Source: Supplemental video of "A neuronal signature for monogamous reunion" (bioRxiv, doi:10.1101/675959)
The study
The authors image calcium activity in nucleus accumbens neurons of freely moving prairie voles, a monogamous rodent, before and after mating and cohabitation, and ask how activity relates to social choice.

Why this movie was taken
It appears to illustrate the method, imaging during a partner preference test. Left panel: the test apparatus seen from above. The test vole, carrying a head-mounted miniature microscope, moves freely between two opposite-sex voles tethered at the two ends, labelled "Novel" (left) and "Partner" (right). Right panel: false-colour fluorescence, apparently the miniscope view through a GRIN lens implanted in the nucleus accumbens. Neurons express the calcium indicator GCaMP6f (AAV1, synapsin promoter), which brightens when calcium rises; warmer colours presumably mean stronger signal, but no colour key is given. The panels are presumably synchronised. Full tests last 20 min; the portion shown, playback speed, scale, animal, sex and imaging session (day 0, 6 or 20) are not stated.

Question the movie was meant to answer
What does calcium activity in the imaged field look like while the vole moves among and interacts with the two tethered animals?

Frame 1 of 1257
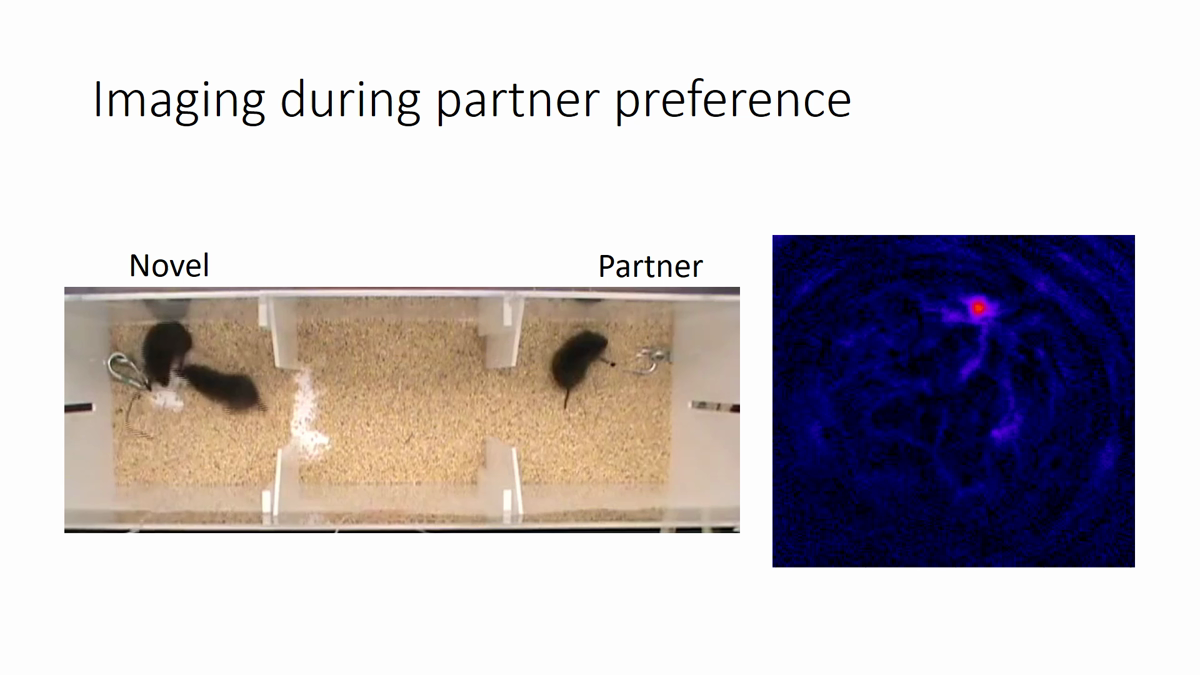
Prairie voles form lasting pair bonds, and the nucleus accumbens helps turn contact with a mate into selective attraction. In rodents, most accumbens neurons are GABAergic medium spiny neurons. They sit at a very negative resting potential and fire sparsely, when cortical, amygdalar and hippocampal inputs converge; dopamine and oxytocin tune that drive, and work in voles ties both to bonding. Firing opens voltage-gated calcium channels, so GCaMP6f reports it indirectly, rising quickly and decaying over hundreds of milliseconds. The synapsin promoter does not separate D1 from D2 cells or interneurons. The test lets a free vole choose between partner and stranger, and asks which cells become active as it approaches or leaves each.

At the start, the test vole is already with the stranger: two animals are nearly touching in the novel chamber, the one beside the tether clip probably being the novel vole, while the partner sits alone at the far end. One compact source, probably a soma, dominates the calcium signal while most of the field is dim, as expected of sparse firing. Fainter branching strands below it could be neurites, or vessel edges left by background processing. One frame cannot link this activity to the stranger.

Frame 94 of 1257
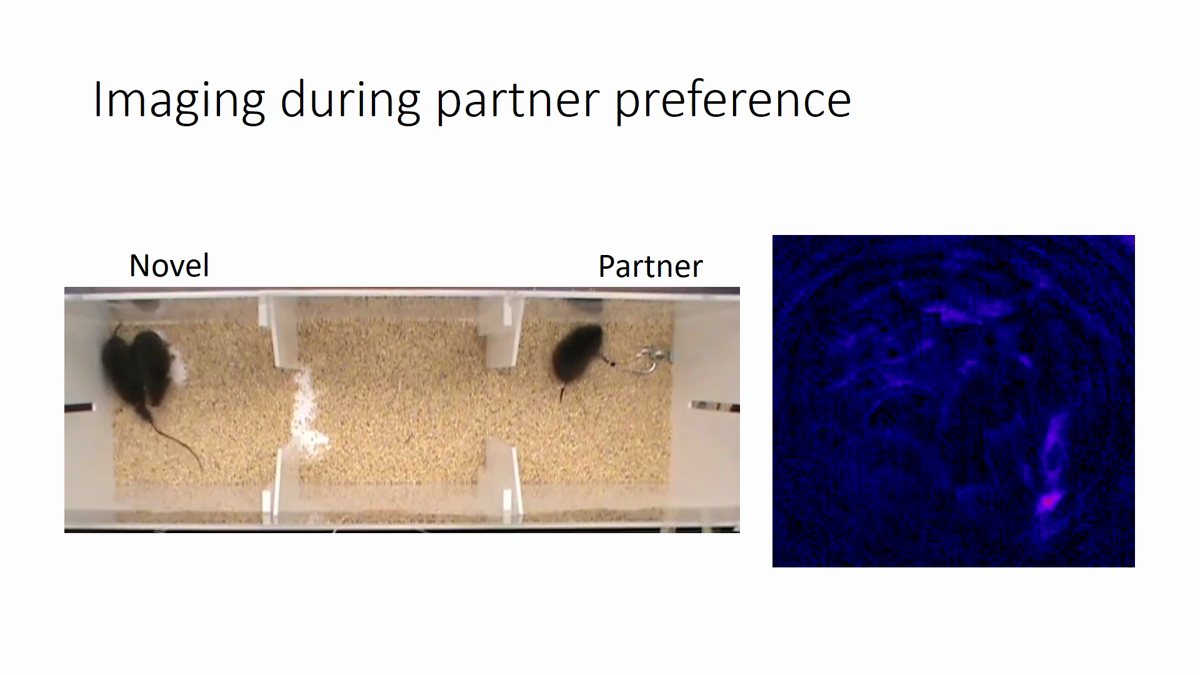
The accumbens neurons take turns while the test vole's social setting stays much the same. It remains with the stranger, moving from near-touching to pressed side by side and then against the end wall, while the partner sits alone. The first active cell fades as a source farther toward the field's edge flares and then dims gradually. Several small sources near the centre follow, then one on the opposite side; after a near-quiet moment, an elongated patch with a compact bright spot appears near the periphery. These are probably brief bursts in different neurons, each followed by calcium clearance and indicator decay.

Such turnover suggests that contact alone does not hold one fixed set of cells active; changing movement, sniffing or arousal could recruit different inputs, but the view cannot separate these. The branching strands persist after the first source fades, favouring vessel edges over that cell's neurites. The elongated patch could be a process, overlapping cells or tissue motion.

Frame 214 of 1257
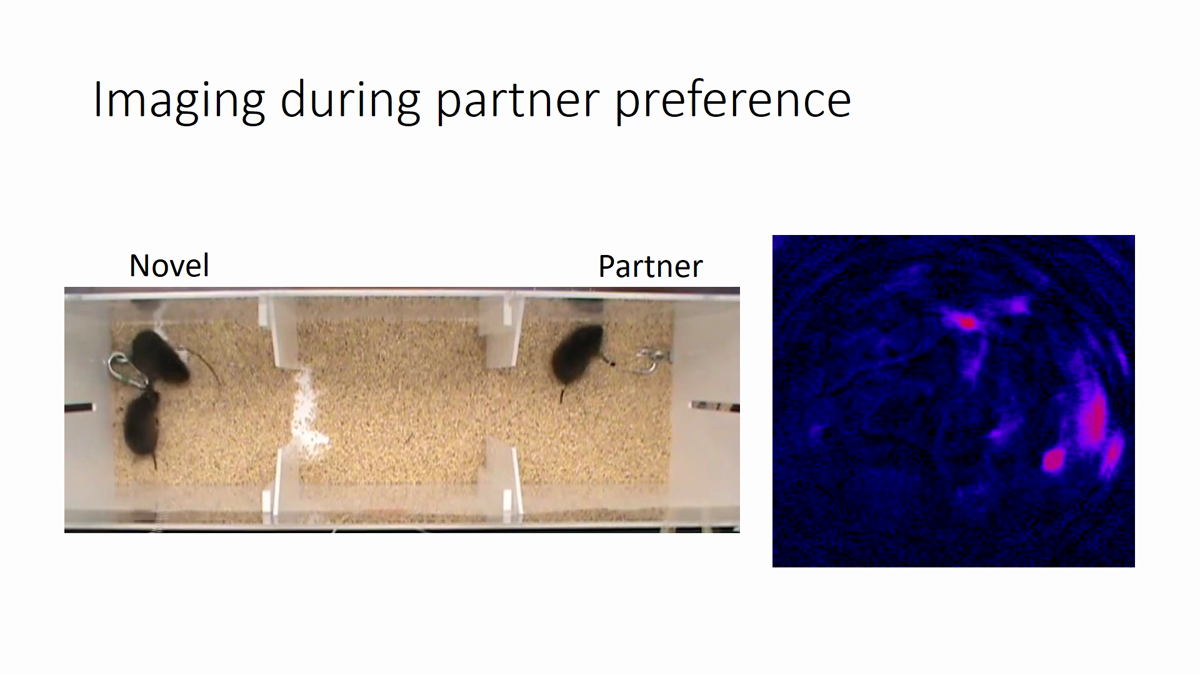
The accumbens shifts from scattered turnover to a joint burst, although the test vole has not left the stranger's chamber. A cluster near the upper edge activates first, its brightest source changing as different cells fire. It fades, small sources flicker elsewhere, and the field nearly quiets. A compact peripheral soma then lights abruptly, more than two soma widths from the earlier bright spot, so it is a different cell in the same region. Sources near it and in the upper field join it one after another, so the burst builds by staggered recruitment.

The fixed strands barely move, so tissue motion explains these patches poorly. In mouse striatum, co-activity is greater among nearby spiny neurons and probably arises from shared excitatory input (PMC12844889), though out-of-focus one-photon light could exaggerate the clustering here.

Meanwhile the test vole breaks contact, walks to the side wall, returns, turns away once more and comes back nearly touching. The peripheral soma lights just as it returns. Movement, renewed contact or arousal could drive the burst; one occurrence cannot distinguish them or show stranger selectivity.

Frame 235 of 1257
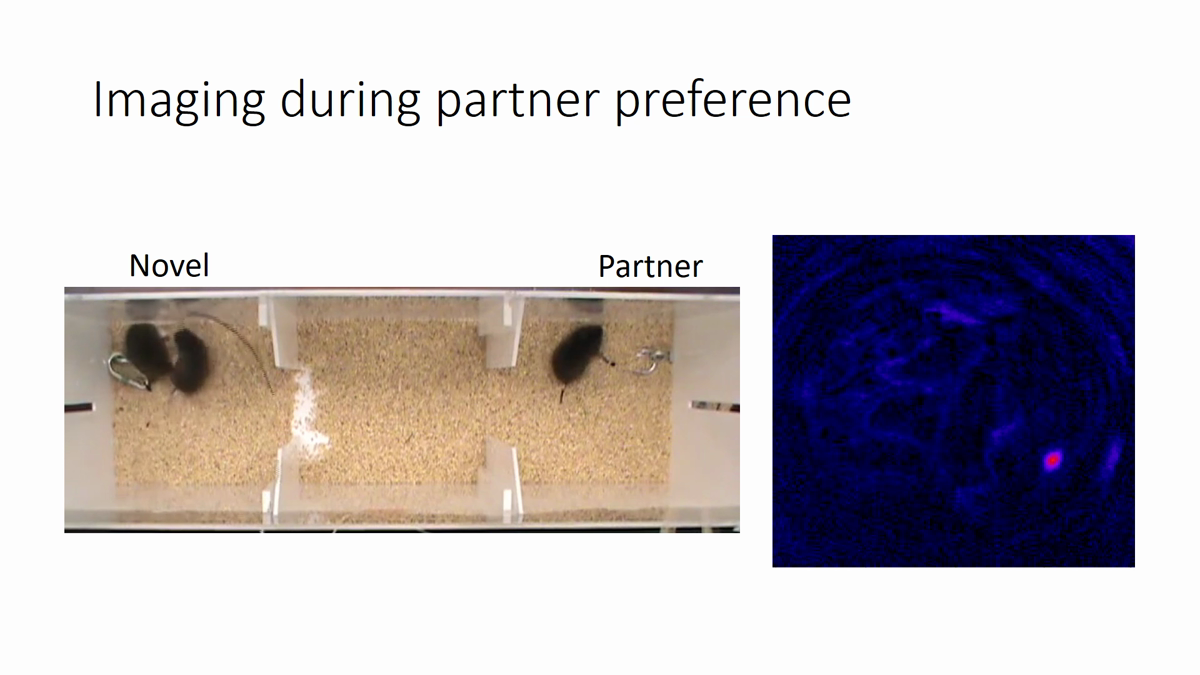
The joint burst breaks up, and its members recover at different rates. The elongated patch fades first, the upper source dims steadily, and the narrow source at the field edge peaks slightly later and declines more slowly. One compact source, probably a single soma, outlasts them all. It was also the first to light, yet it is about as bright late in this interval as when the others joined, while the patch and upper source have lost most of their signal. A large initial calcium load would only have decayed, so this cell probably kept firing. Members of the burst therefore overlap in time rather than sharing one brief drive.

Meanwhile the freer animal, the test vole, turns away from the stranger, loops back and settles against its side. Overall activity falls as close contact resumes, so contact alone is a weaker explanation for the burst. During the loop the strands brighten briefly across the field along with one corner, which looks more like brain motion or background change than firing, again favouring vessel edges.

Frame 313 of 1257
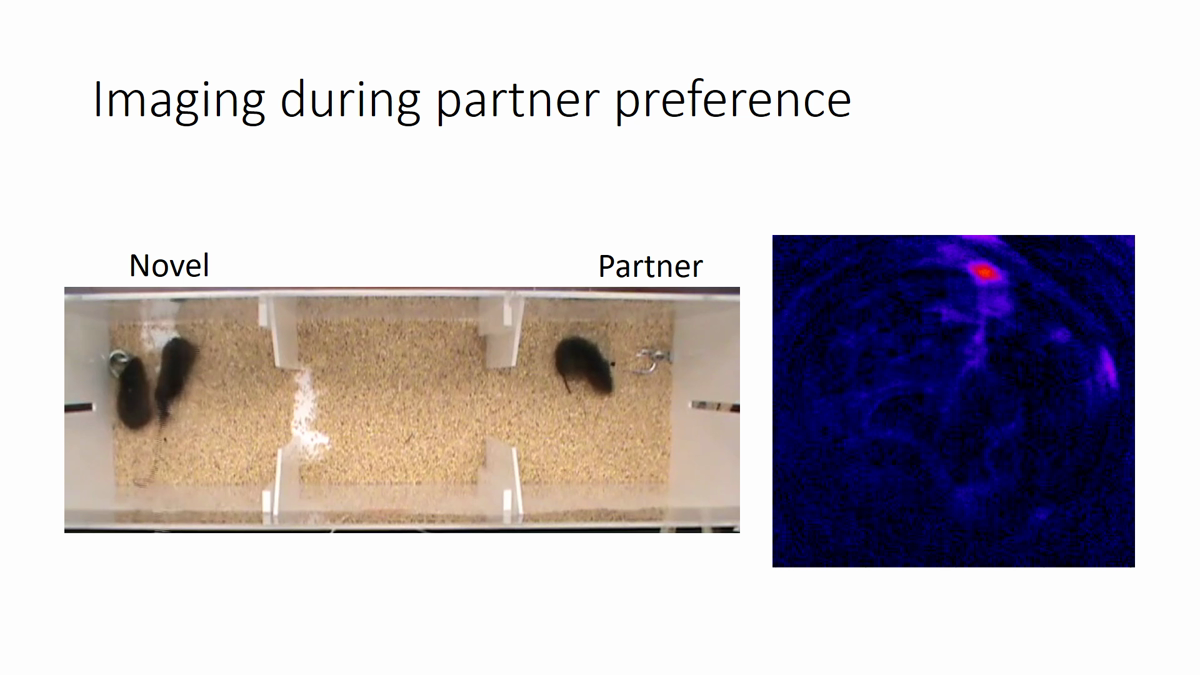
The accumbens returns to turnover, recruiting small, changing groups while the test vole stays with the stranger. The soma that outlasted the joint burst dims only slightly while another cell flares in the upper field, then both fall faster; this gentle slope followed by a steeper fall fits continued firing better than slow calcium clearance. Different upper and central sources light up next and fade, and after a lull an edge source rises first, fades, and rises again with a strong one at the top of the field and a weaker neighbour.

The voles meanwhile overlap tightly, turn rapidly around each other, then settle side by side. Lulls occur both in the tightest contact and after they separate, so proximity does not set the activity level here; brief movements or sensory input may, but nothing repeats clearly enough to say.

Glow also runs from the top source down a narrow track. It could be a process, overlapping cells, or out-of-focus light bounded by vessels. The strands elsewhere brighten briefly again without the top source, supporting a background origin for those.

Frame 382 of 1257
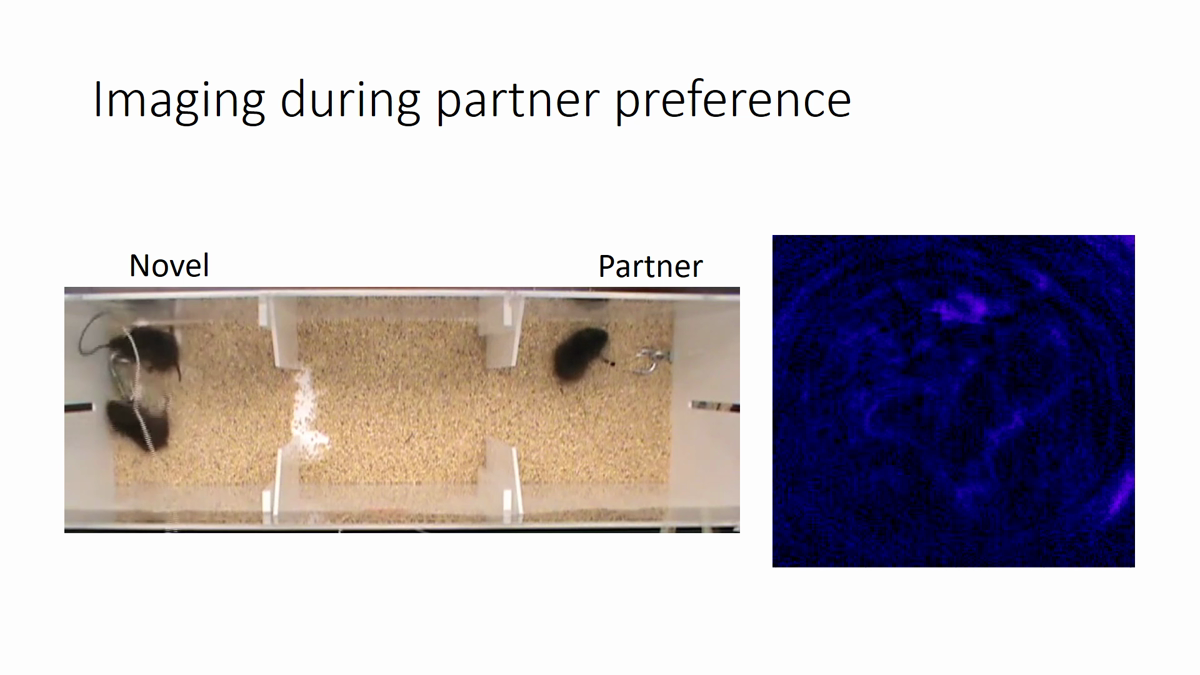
The accumbens builds another joint burst, then falls almost silent while the test vole is still against the stranger. The top source strengthens as a compact source, probably one soma, flares beside it and an elongated source rises at the lower periphery. The top source then collapses while the soma stays strong and the peripheral one peaks. Both later fade, so these are probably different neurons with overlapping but separately timed drive.

The two voles barely shift during this rise and fall, so large body movement is not needed for a burst; sniffing, small head movements or internal state could still contribute. When they then turn and separate around the tether, only a modest upper cluster activates briefly. Vigorous movement therefore does not reliably recruit these cells either.

The narrow track below the top source vanishes while that source brightens, so it was probably not that cell's process; separate cells or background light fit better.

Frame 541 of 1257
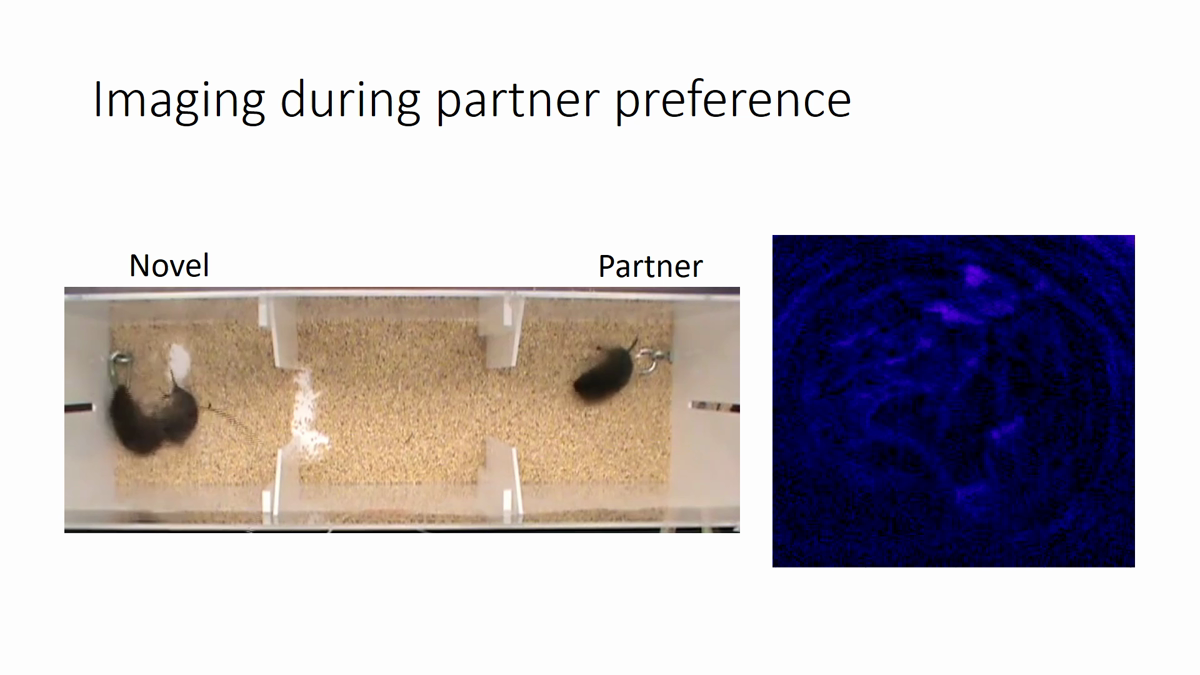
The accumbens fires mostly single cells, then briefly recruits a scattered set of neurons before returning to sparse activity. A rim source flares first and decays in place. A compact lower soma then fires, and as it fades two strong compact sources, probably somata, light up in the central field together with weaker ones farther out. Most of this signal is gone within about ten frames. Because the group is spread out, out-of-focus glow from one neighbour explains it poorly; separate cells receiving a brief common input is more likely.

The voles are in close contact and barely shift during this sequence, so a change in proximity does not readily explain it; sniffing or small movements could. A vigorous tangle follows within a few frames, yet the firing simply dies away, so rapid body movement is not enough to recruit these cells. The voles separate, return and finish pressed together. Activity stays modest: a rim source, a small central soma that lights as the strands brighten, then two upper sources. There is still no partner visit for comparison.

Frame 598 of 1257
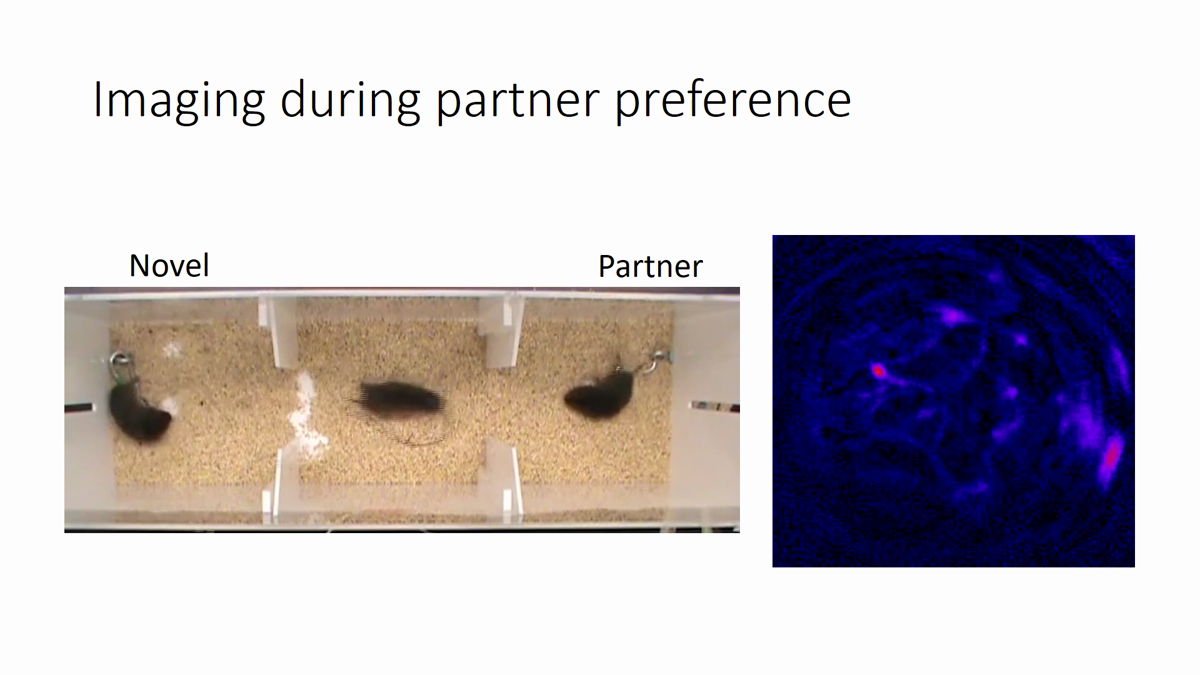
The accumbens moves from a lull into a new burst, and its active set changes as the test vole finally leaves the stranger. An upper source flares and fades, leaving the field nearly quiet. While the voles tangle around the tether, a compact upper source, probably a soma, brightens with several small central ones. As the pair separates, that soma stays strong but most central sources fade. Once the test vole reaches the middle chamber, the soma has dimmed, another on the opposite side has risen from a faint signal, and peripheral sources are strong.

The soma holds its position as it rises and decays, so field drift does not explain its change. The burst began before departure, so leaving did not start it; the later handover could reflect locomotion, loss of contact or approach to the partner. In other striatal recordings, locomotion recruits many spiny neurons, so this single crossing cannot isolate a social signal. A few dim patches persist throughout and may be background rather than bursts.

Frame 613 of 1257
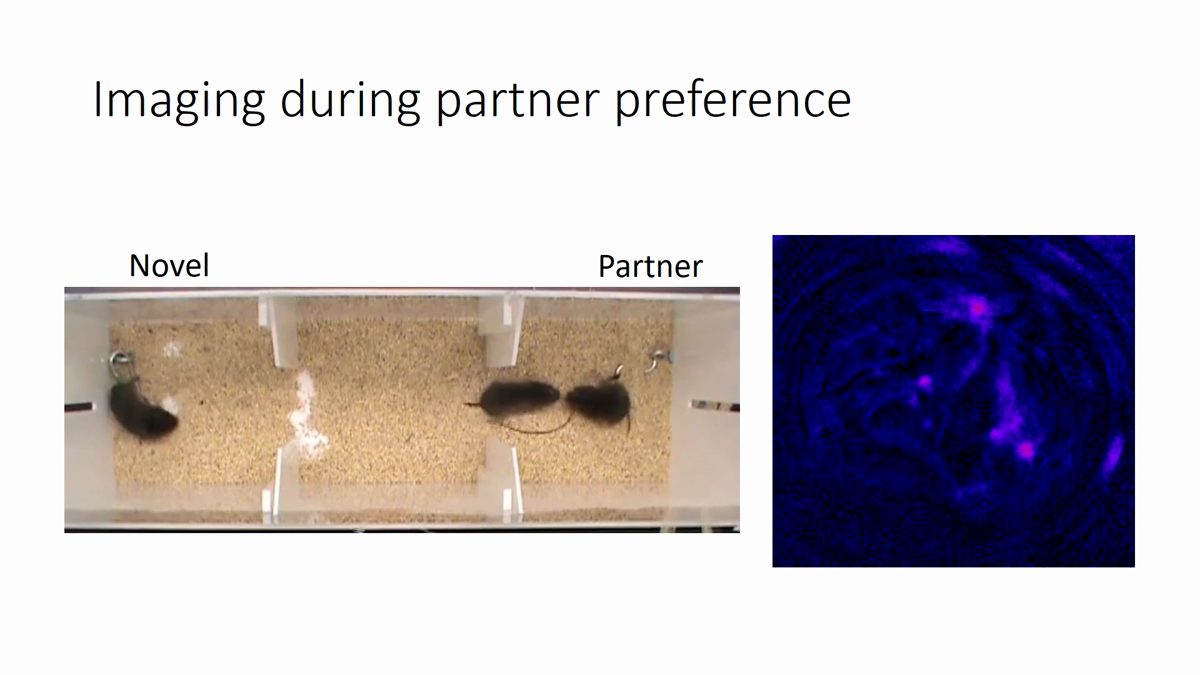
The accumbens passes activity through three successive groups as the test vole makes its first approach to the partner. The opposite-side soma and the diffuse patch by the field edge fade during the crossing, while the edge source beside them declines slowly. As the vole reaches the partner's doorway, three compact central sources, probably neighbouring somata, rise together; two then dim while one lasts longer. A compact peripheral soma with a patch of glow and an upper source strengthen last, and the upper source is still rising here as the voles come nearly nose to body.

This order suggests that different neurons are driven at different stages of the approach, perhaps by locomotion, slowing, odour or expected contact. The peripheral soma starts rising before the voles meet, so touch did not trigger it. The upper source sits exactly where the movie's first active cell lay beside the stranger, in a field that has hardly moved, so it is probably the same cell and not partner-selective. The track below it appears before it peaks, again fitting a vessel edge or background.

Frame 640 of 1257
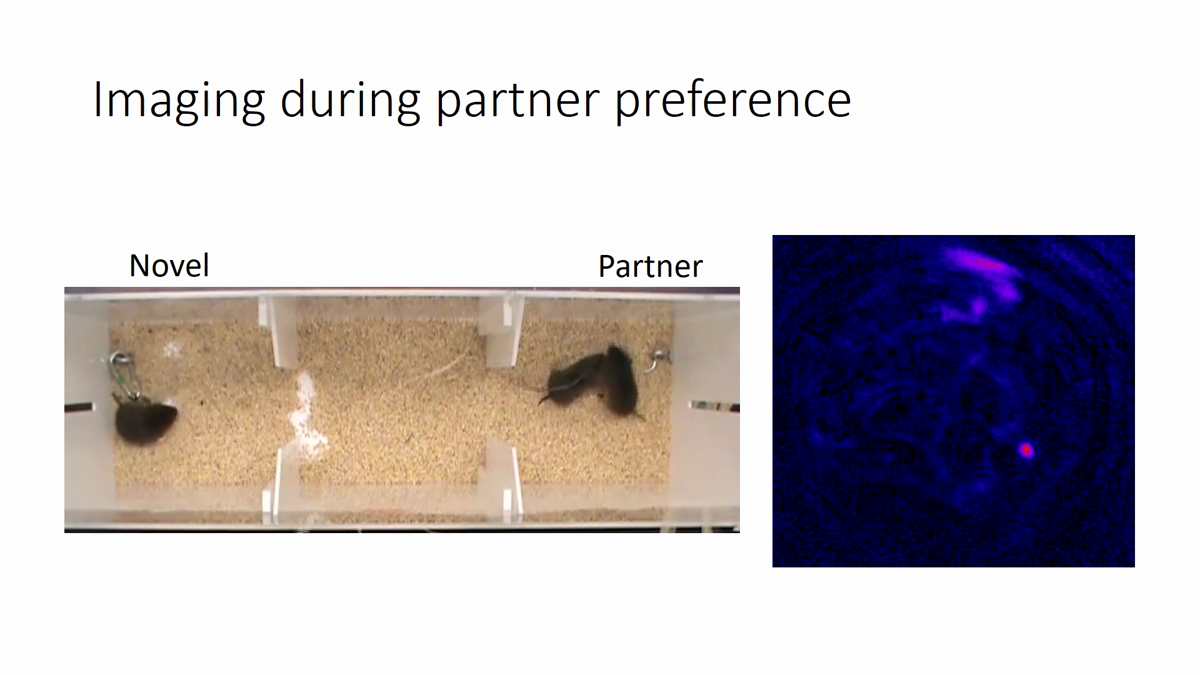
The accumbens neurons that rose together on approach now separate, and one fires again as the test vole settles against its partner. As nose-to-body contact becomes a tangled turn, the upper source, probably a soma, keeps strengthening while the compact peripheral soma fades almost to background. The upper source then declines as the pair stays almost still in contact, and the peripheral soma flares back at the same position. This fall and recovery at a fixed spot suggests one cell driven twice, whereas leftover calcium would only decay.

A small soma on the opposite side also lights and fades, and a broad group near the top edge activates last. With posture nearly constant, locomotion explains this late handover poorly; sniffing, small head movements or internal state are likelier. Contact with the partner, like contact with the stranger, is therefore accompanied by turnover, and nothing here is clearly partner-selective.

